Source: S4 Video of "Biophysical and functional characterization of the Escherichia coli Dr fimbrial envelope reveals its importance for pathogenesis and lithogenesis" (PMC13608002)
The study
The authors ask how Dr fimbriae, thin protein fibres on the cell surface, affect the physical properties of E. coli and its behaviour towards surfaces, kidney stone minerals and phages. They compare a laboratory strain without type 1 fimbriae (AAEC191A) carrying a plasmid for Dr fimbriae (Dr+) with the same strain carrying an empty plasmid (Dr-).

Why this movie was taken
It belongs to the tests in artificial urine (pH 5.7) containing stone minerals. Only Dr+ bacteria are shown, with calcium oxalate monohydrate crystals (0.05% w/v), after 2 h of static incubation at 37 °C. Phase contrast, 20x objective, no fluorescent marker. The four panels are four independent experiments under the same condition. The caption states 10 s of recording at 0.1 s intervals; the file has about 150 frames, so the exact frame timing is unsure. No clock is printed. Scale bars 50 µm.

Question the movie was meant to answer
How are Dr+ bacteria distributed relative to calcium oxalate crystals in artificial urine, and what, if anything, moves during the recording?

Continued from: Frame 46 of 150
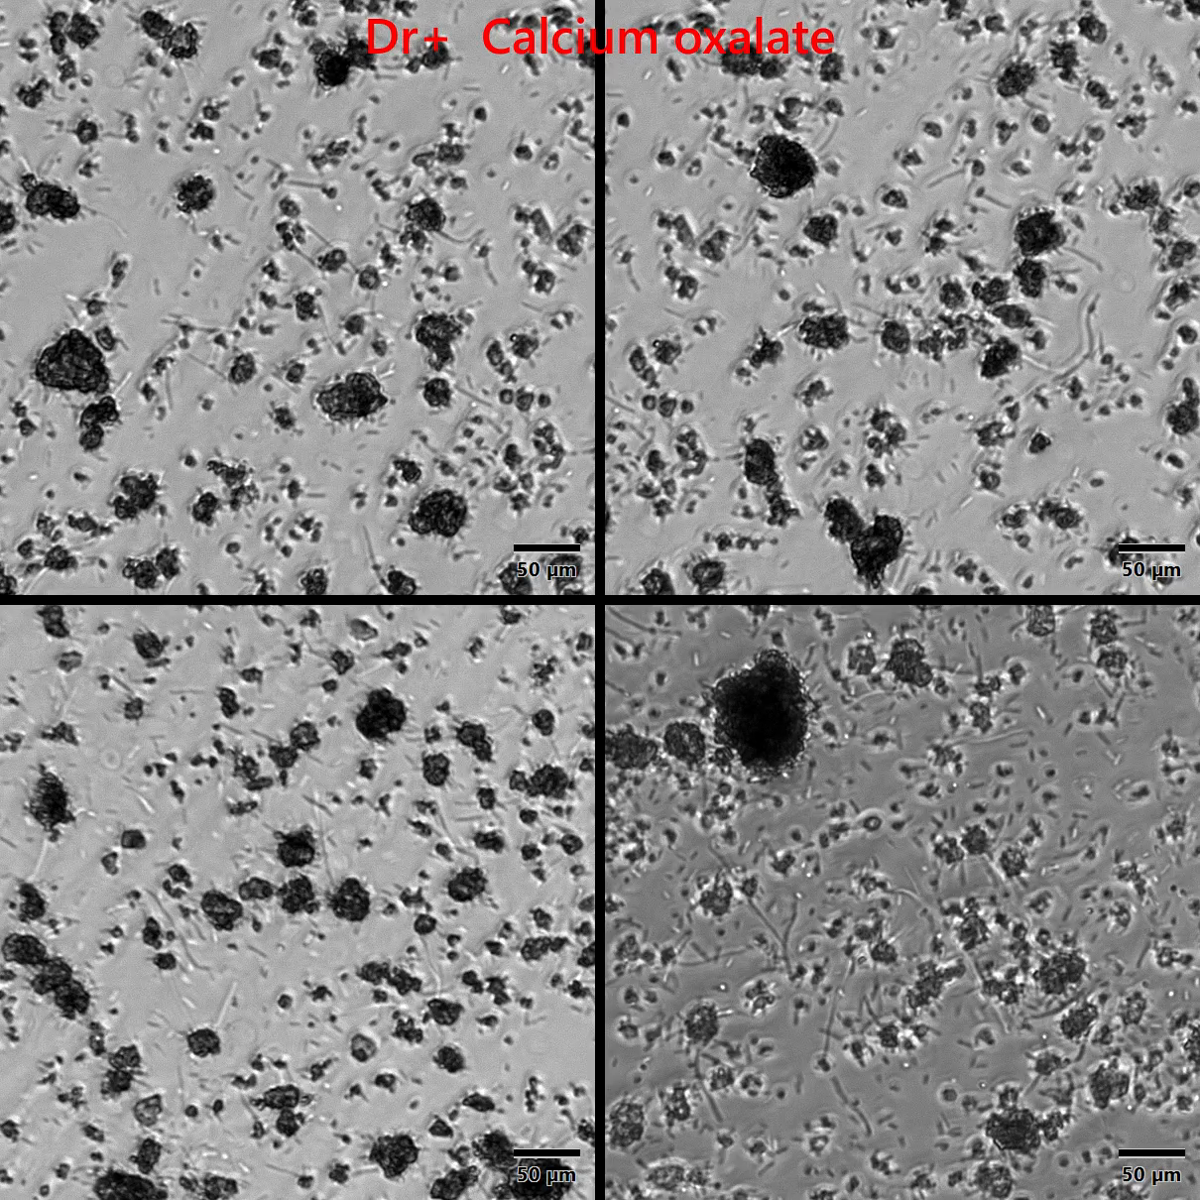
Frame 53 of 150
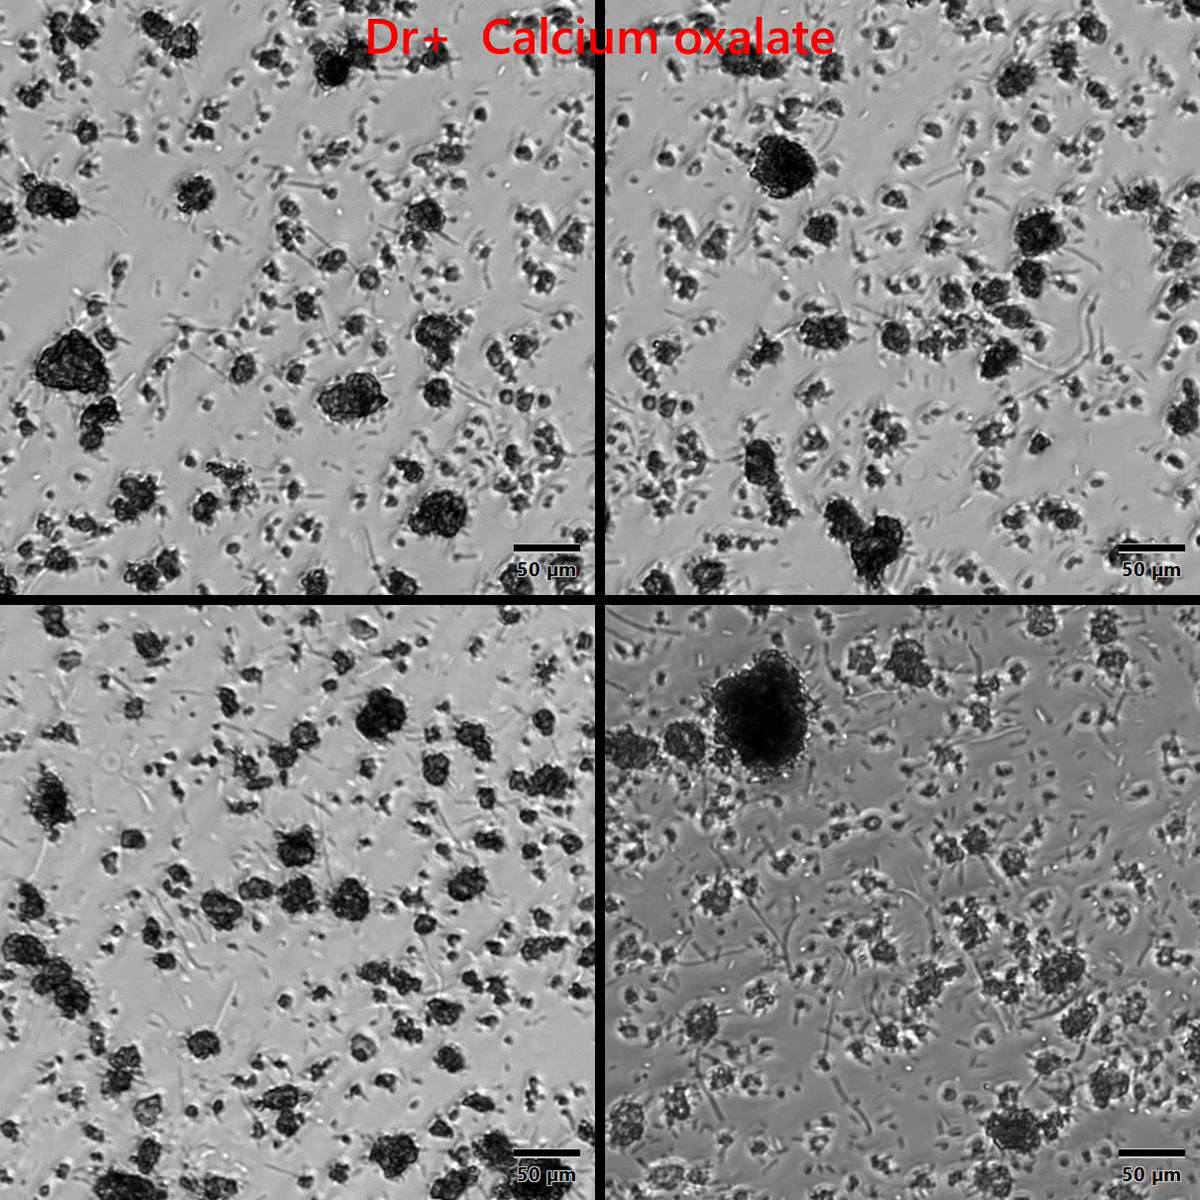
A bacterium held on the mineral swings out of the plane of view. On the small clump in the second field, the projecting rod shortens to a compact spot and stays at the same site, as a rod would when it turns end-on while held at its base. Such free pivoting points to a flexible, local contact and not to a cell lying along the crystal. Most fringing rods elsewhere keep their angle, so they may touch at more points or be crowded by neighbours.

The crystal shared by the first two fields tilts by about 1.3 µm in this half second and a clump in the third field by about 1 µm, while most crystals do not move measurably.

No swimmer can be followed clearly here; most free rods only change sharpness. The long incubation helps explain where they are: non-swimming cells sink slowly, and over 2 h many would collect near the floor beside the settled crystals. Lying beside mineral is therefore weak evidence of binding, whereas pivoting on it is stronger.

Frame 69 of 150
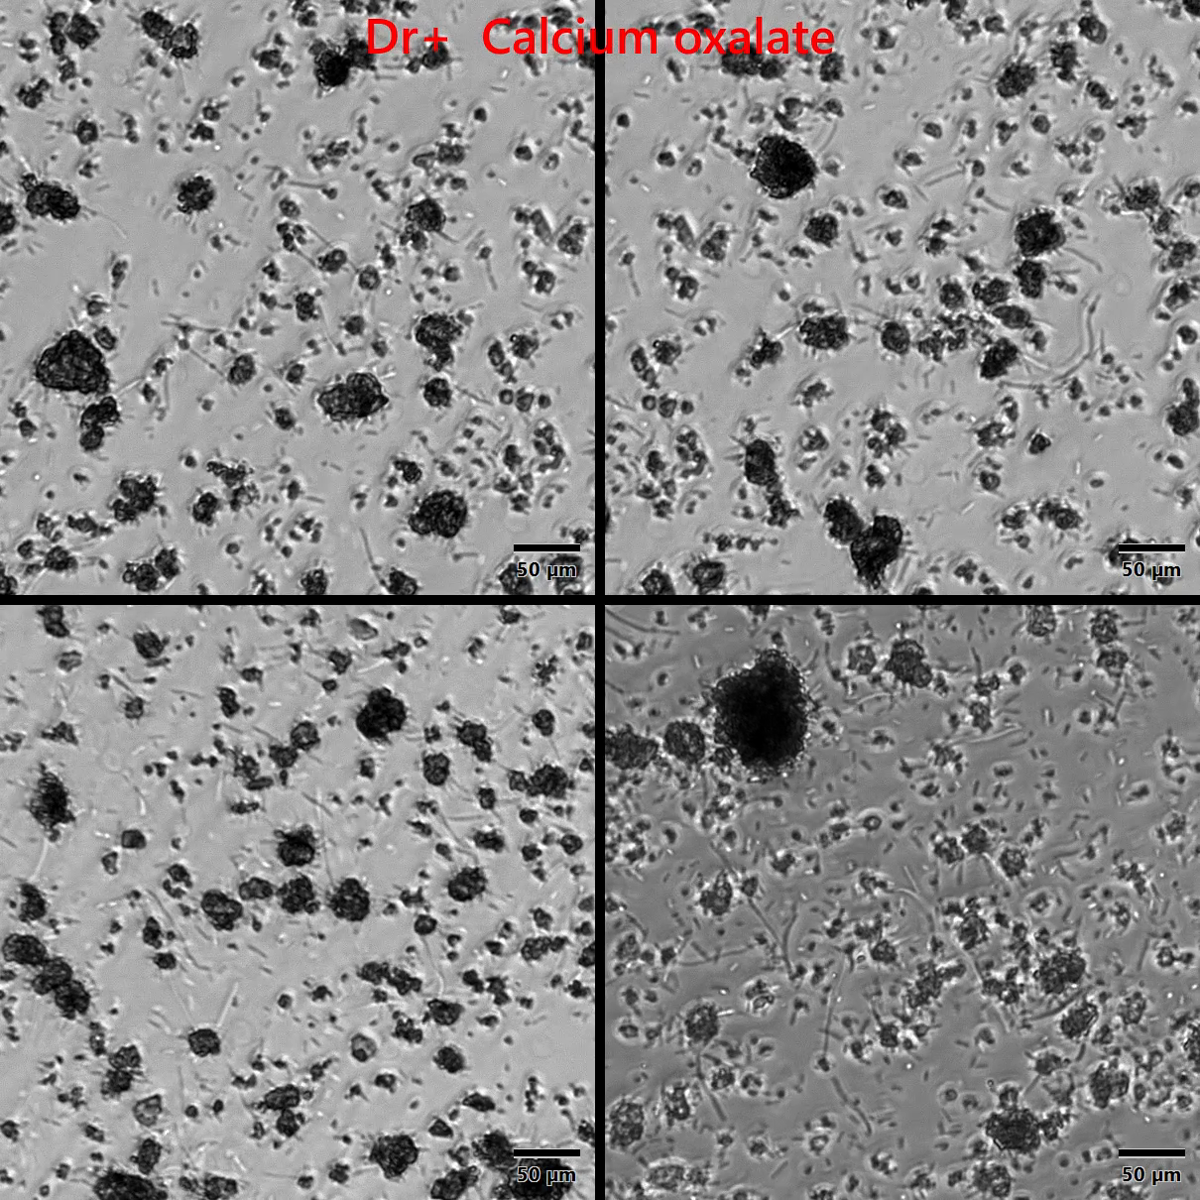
A motile bacterium leaves the mineral. In the second field a small cell appears against the edge of a clump, moves along that edge for a few tenths of a second, passes close to a pale cell in open fluid, and by the end of this 1.1 s is under way toward a group of small crystals. The rod held on the same clump meanwhile swings back into view and stays. Side by side, the two show that contact with mineral can be brief or lasting.

Elsewhere the fringe persists. In the third field, a crystal with a long pale thread standing from it rocks by about 1.6 µm, and another clump by nearly 2 µm, while surrounding mineral is still. Thermal motion should move grains of this size by a few tenths of a micrometre at most, so the rocking is probably driven, perhaps by flagella of attached cells or by threads tugging; no flagella can be seen. Most crystals carry a fringe and do not move, so being fringed is not enough.

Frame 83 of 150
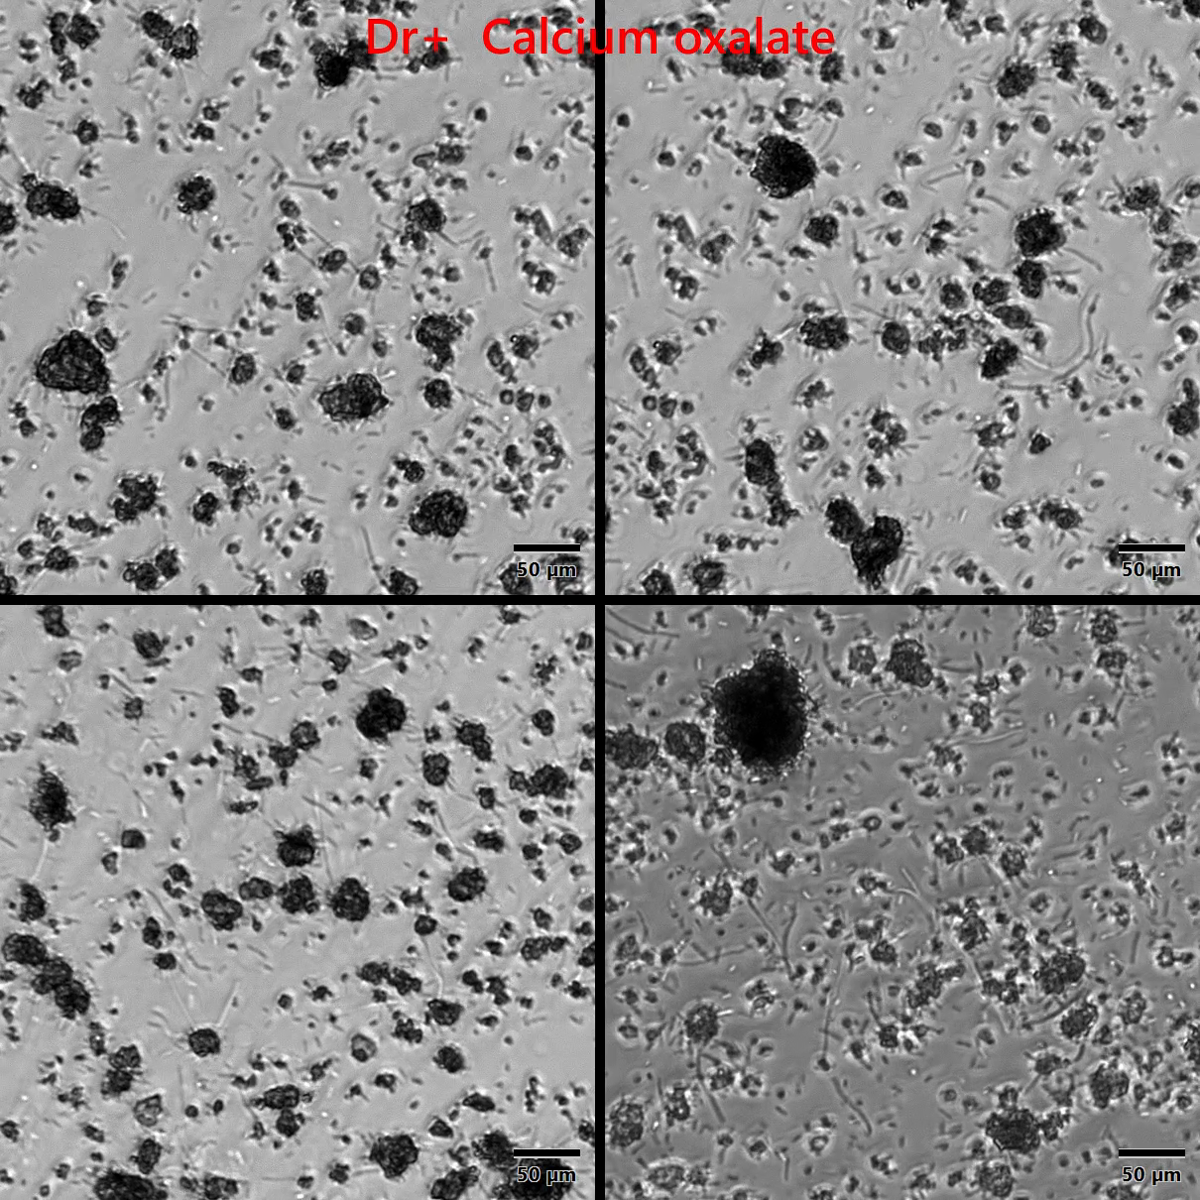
The motile bacterium in the second field crosses open fluid in a smooth run and slows at a small crystal. At its fastest it covers about 60 µm per second by the scale bar, some six to seven body lengths, then it hangs against the crystal edge as this 0.9 s ends. A second, fainter cell makes a directed run in the same field. Swimming is therefore present in this population, although most free rods still show only the slight shifts of Brownian motion.

The threads show two kinds of hold. In the first field, one straight thread reaches from crystal to crystal and keeps its course, as if held at both ends; its neighbour, rooted on a single crystal, has swung nearly 30 degrees since the start. If the first thread does touch both crystals, such cells could link mineral into larger clusters, but no crystal is drawn in here.

One crystal shared by the first two fields keeps rocking by about 1.2 µm, so the motion is repeated and not a single settling event.

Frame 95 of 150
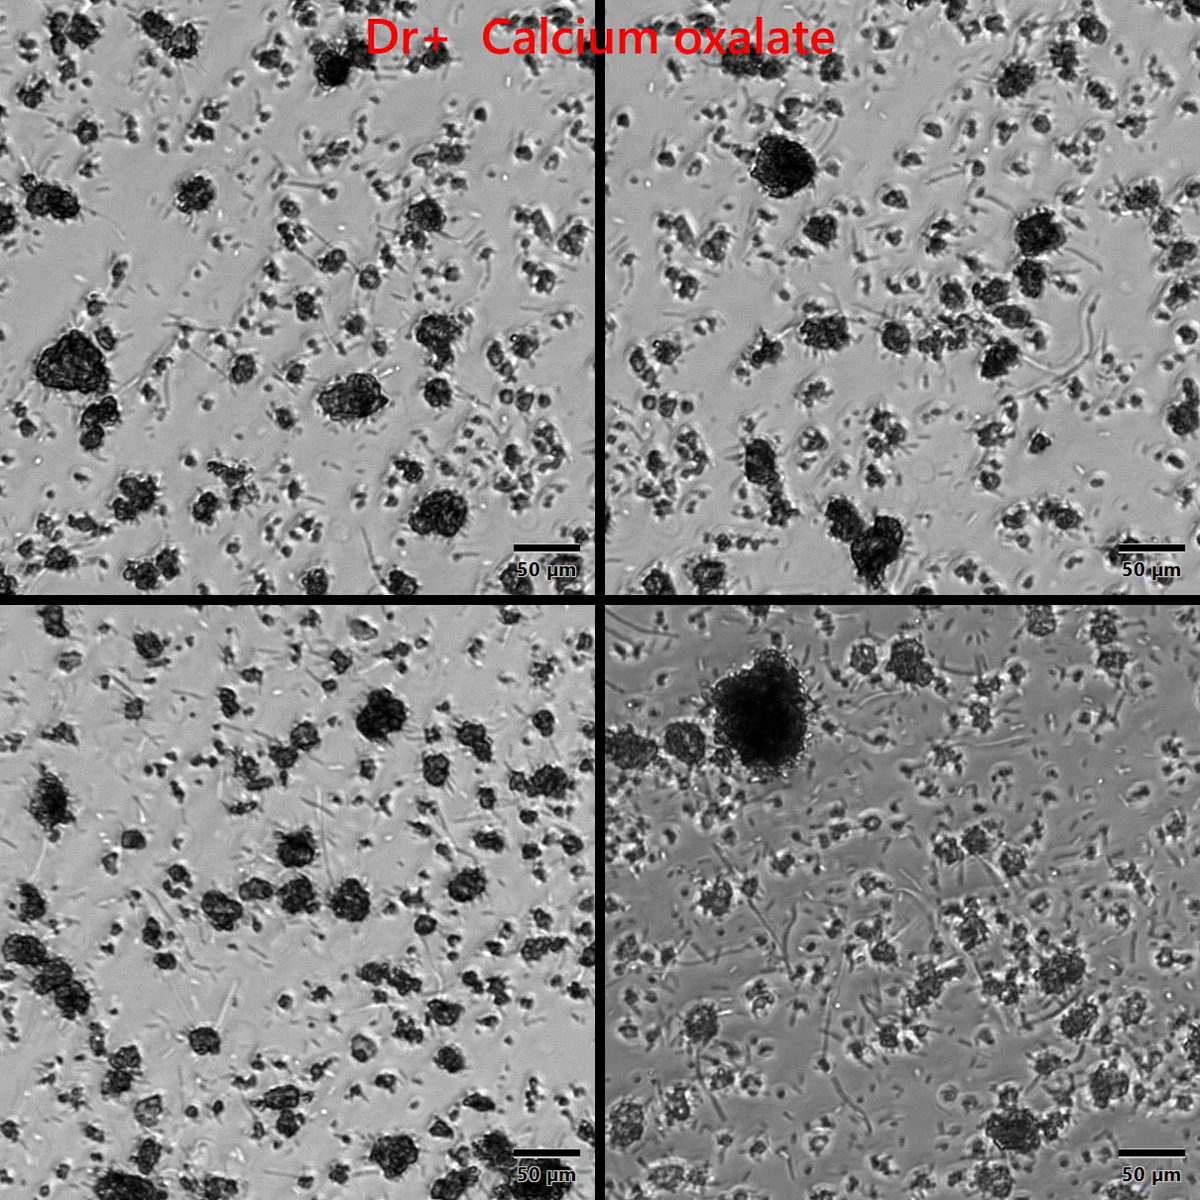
The swimmer in the second field stays against the small crystal for only about half a second and then swims off, reaching the edge of a large fringed crystal by the end of this 0.8 s. Dr+ cells can thus touch calcium oxalate and leave. The contact may have been too short or too glancing for many fibres to engage, the cell may carry few fimbriae, or its motor may be strong enough to break the first bonds; the frames do not decide.

The settled fringe behaves differently. Rods already on the crystals keep their sites while some wobble in place, and none of those I can follow is lost. A few crystals still rock, the one shared by the first two fields by about 1.8 µm.

The remaining free rods, often pale because they lie above or below focus, shift slightly as diffusing cells would.

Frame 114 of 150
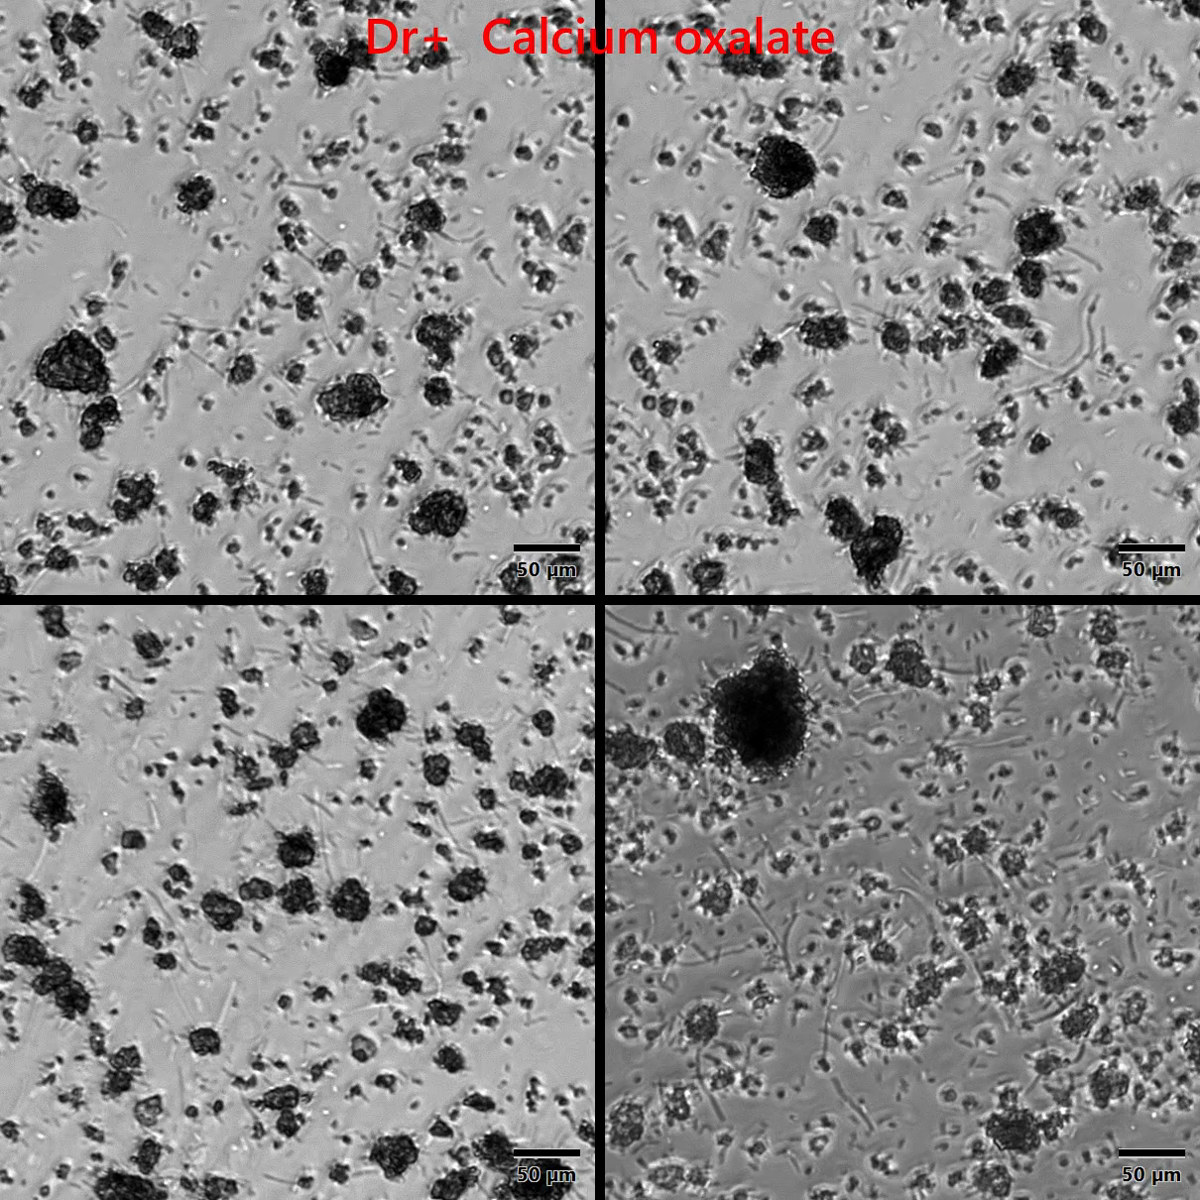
The swimmer in the second field turns away from the large crystal and runs in an arc through the gaps between mineral, covering about 45 µm by the bar in this 1.3 s. It has now visited two crystals without staying on either. Because the fringe beside its path does not change, the fringed cells are held in a way that this visitor is not.

Mineral is also moving in the same field. A small crystal beside a round neighbour, with a thread leading away from it, turns and shifts; a larger crystal shared with the first field rocks by nearly 2 µm. A thread or attached cell could be levering them, but the force itself is not visible.

Still fluid is a mild test of attachment. In other work, Dr+ E. coli bound to host cells or type IV collagen resists flow almost irreversibly (PMC7004390); whether the hold on mineral is as strong cannot be judged from these static chambers.

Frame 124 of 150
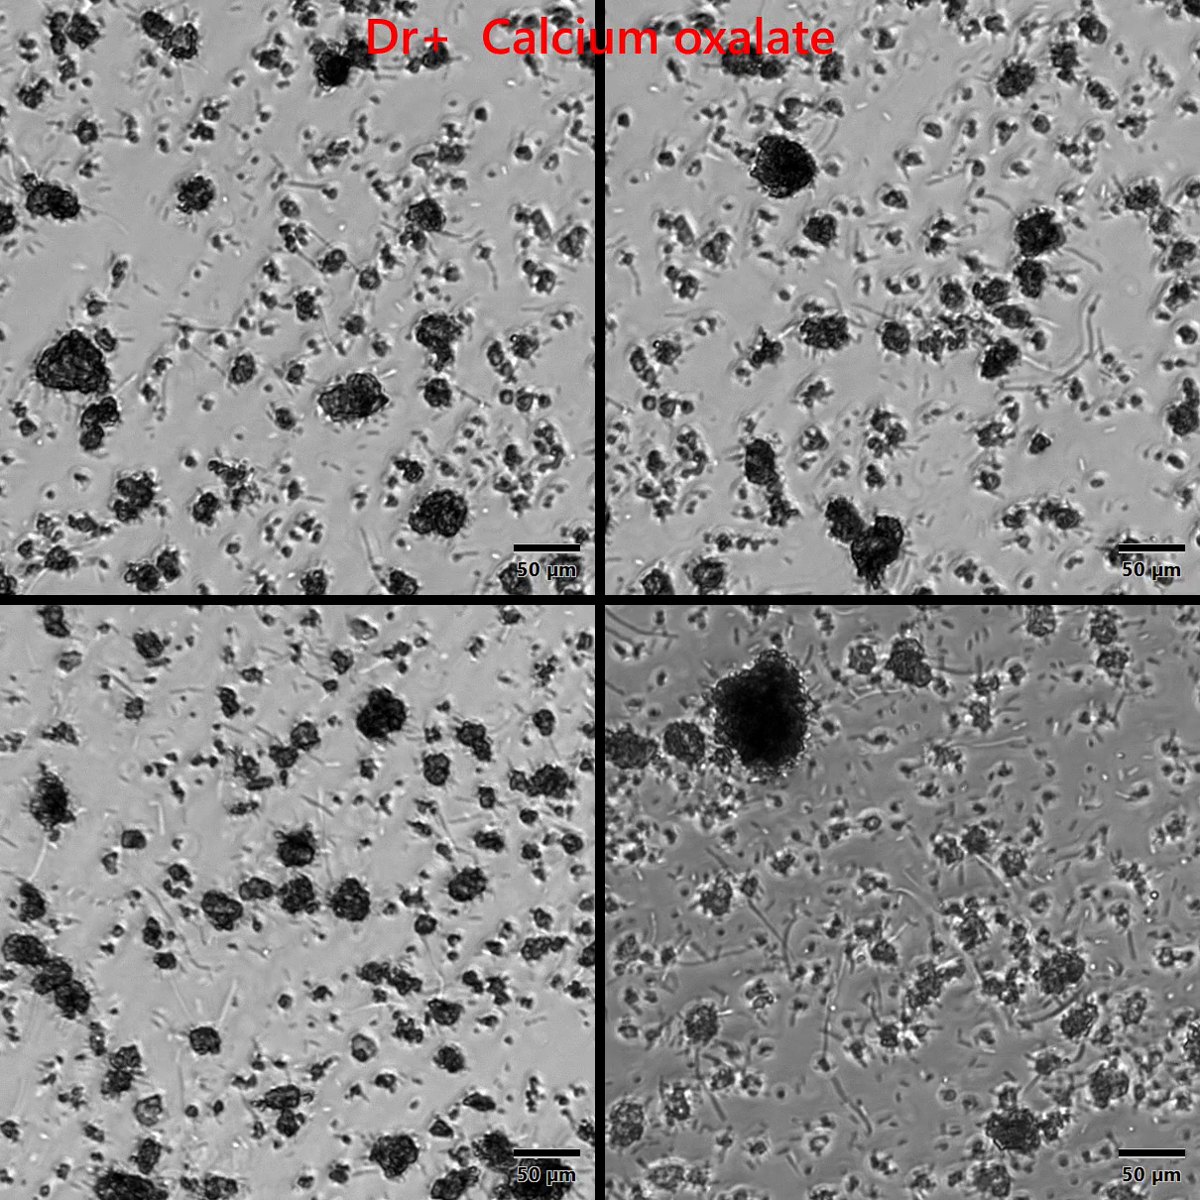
A small crystal in the second field swings around its neighbour. During this 0.7 s it rolls to the neighbour's side, with a thread still extending from it, while the crystals around them stay in place. It had been shifting before, so this looks like continued pulling or pushing on one loose grain. A cell or thread attached to it is the likely source; drift or flow would have moved other small grains too.

The swimmer in the same field passes another crystal and continues into open fluid. Fringing rods elsewhere hold their sites.

The radial pose of the fringe raises a question about contact. In other work, fimbriae of this type usually cover the whole cell, so cells could also lie flat, where they would be hidden against dense mineral. The outward rods are therefore only the visible part of the bound population, and their pose is weak evidence for a special adhesive pole.

